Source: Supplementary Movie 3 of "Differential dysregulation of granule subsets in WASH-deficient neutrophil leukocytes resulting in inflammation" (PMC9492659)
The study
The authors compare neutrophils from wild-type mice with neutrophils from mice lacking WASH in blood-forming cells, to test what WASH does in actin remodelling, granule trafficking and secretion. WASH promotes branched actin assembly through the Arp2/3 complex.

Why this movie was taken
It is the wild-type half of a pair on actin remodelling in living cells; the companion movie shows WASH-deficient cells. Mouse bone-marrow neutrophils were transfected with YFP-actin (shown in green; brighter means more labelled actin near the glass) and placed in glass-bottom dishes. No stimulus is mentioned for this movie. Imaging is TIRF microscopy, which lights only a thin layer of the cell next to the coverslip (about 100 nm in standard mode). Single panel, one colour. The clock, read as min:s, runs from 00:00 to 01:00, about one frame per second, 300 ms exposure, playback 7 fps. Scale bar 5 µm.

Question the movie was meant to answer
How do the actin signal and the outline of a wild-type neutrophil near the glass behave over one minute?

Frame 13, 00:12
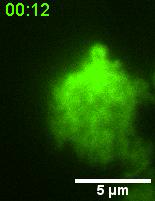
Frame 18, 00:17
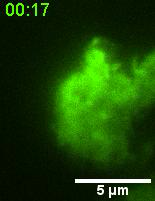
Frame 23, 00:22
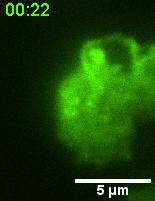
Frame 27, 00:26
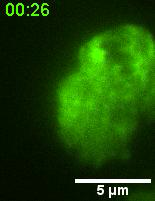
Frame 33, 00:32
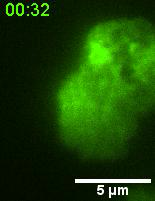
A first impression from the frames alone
An outward-bowed thin actin rim spans two existing actin-rich structures within 1–2 s, around an actin-poor interior that fills from one side. Seen: a faint line at 00:19 becomes a continuous arc at 00:20 from knob tip to sheet. The area inside is dim, then fills mainly from the sheet side by 00:26 while the crest advances. Known: a pressure-driven bleb starts actin-poor and rebuilds its cortex. Free-standing neutrophil sheets can touch glass along a line, and macropinocytic or phagocytic cups have actin rims. Inference: near-simultaneous appearance along the whole arc suggests the edge of a raised sheet landing, or a cup rim, more than an edge creeping along the glass. Continued advance with one-sided filling fits a simple bleb less well. The background does not mention such a structure.

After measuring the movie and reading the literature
Thin actin arc bridges a gap, then fills
In one crawling mouse neutrophil a thin curved line of actin appears on the glass ahead of the cell within about two seconds and the dark pocket behind it then fills, which most likely means that the edge of a raised membrane sheet touched down, a behaviour already proposed for neutrophil-like cells.

The first reader described a thin outward-bowed actin line bridging the gap between the front knob and the sheet beside it, with a dark pocket behind. It is real. The rim is absent at frames 18-19, partial at 20 and continuous at 21 (rim minus pocket -8, 0, +22 grey at frames 19-21), and after glare subtraction is first detectable at frame 19. It starts in the middle and reaches the sheet end one to three seconds later, so 'near-simultaneous' is slightly strong. The pocket fills about 1 µm in 4 s from the sheet side, then from the knob side, while the crest advances at about 9.5 µm/min.

It repeats: 3 events in 2 of 2 cells with labelled actin. The same cell put down a separate line on its right at frames 2-5. The WASH-deficient cell begins with an arc around a dark pocket. The pocket fills from adjoining actin in 3 of 3, but sideways in only 2 of 3; the second WT pocket filled from the body. Onset was seen in 2 of 3.

What causes it is untested. Height, membrane position and molecular drive cannot be read from one actin label in TIRF. I favour the edge of a raised sheet touching down (65 %), mainly because one arc is an open line detached from the cell and because the speed matches free-standing sheets. Several results speak against certainty. The glare model agrees with the pocket's brightness during the event but overpredicts it by 4-14 grey levels before, so weak signal, as in a bleb, is not excluded. The WASH-deficient crest is slower and stops. A bleb is the main rival (18 %).

The source paper shows this cell in Supplementary Fig. 10 at 0, 15 and 30 s with outline maps and measures area growth. The arc falls between those frames and is not described; Figs 2 and 6, also opened, do not show it. The kind of event is known: PMC5614560 proposed, from TIRF with RICM, that thin WAVE arcs in HL-60 cells are sheet edges pressed into the TIRF layer. What is left is actin in primary mouse cells, including one without WASH, and the fill-in from adjoining actin. That is modest, and no frequency or WASH effect can be claimed from one cell each.

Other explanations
1. Bleb with actin assembling at its membrane (about 18 %). For: actin-poor pocket, smooth outward-bowed rim, in 2 events (main, WASH-deficient); the weak pocket signal not excluded by the glare model fits too. Against: main rim advances for 5 s with actin on it; filling begins at one side in 2 of 3; second WT arc is an open line. Needs a membrane dye; not run.
2. Two lamellipodia merging by an edge growing along the glass (about 8 %). For: ends anchored on two structures, sheet end of the rim thickens last. Against: first detected in middle columns.
3. Macropinocytic or phagocytic cup rim on the glass (about 7 %). For: curved rim and pocket. Against: rim moves outward, no closure or vesicle seen in 3 of 3. Needs a fluid dye; not run.
4. Artefact: glare, compression, saturation, focus (under 2 %). Checks speak against it for the rim; the exact darkness of the pocket is limited by glare.

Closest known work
Nearest: PMC5614560 (opened). HL-60 cells make free-standing lamellar sheets; TIRF plus RICM shows WAVE arcs at moving lines of close contact, with the proposal that each arc 'is actually the edge of an individual sheet pressed into the TIRF plane as it extends forward'. Same: thin arc in TIRF, outward movement, similar speed. Differs: WAVE not actin, fMLP-stimulated human line. What is left as new: actin in primary mouse neutrophils with no stimulus mentioned, and pocket filling from neighbouring attached actin, which the passages I read do not describe.
PMC8185649 (opened by keyword): WAVE as a line at lamellipodial tips seen ventrally with membrane dye in TIRF; no pocket filling in what I read.
PMC6805013 (opened by keyword): processive blebs in confined WAVE-null neutrophil-like cells; the bleb rival, in different conditions.
Weiner 2007 is known here only as cited by PMC5614560 (not found). Not opened: PMC9033267, PMC8042924, PMC3206032.

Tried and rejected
Dim membrane-bounded body preceding the rim: suggested by low-range display and a distance control (59 against 40 grey at 12-15 px); a glare model counting light from all sides predicts the measured level, but the model overpredicts by 4-14 grey before the event, so the test is inconclusive rather than negative, and the claim is dropped.
Ridge control on the cell body gave large values from real gradients (median 27, 95th percentile 46), not a usable noise floor; pre-event frames used instead.
Automatic ridge search marked objects mainly in WT f1-7 and f21-24 and KO f1-15, agreeing in time with the events, but it also marks ruffles and filopodia and is not a count of arcs.
General sideways filling: not kept, since the second WT event fills from the body. Movies 1 and 2 cannot test actin rims. Crest positions after f26 not used (limit of search window).

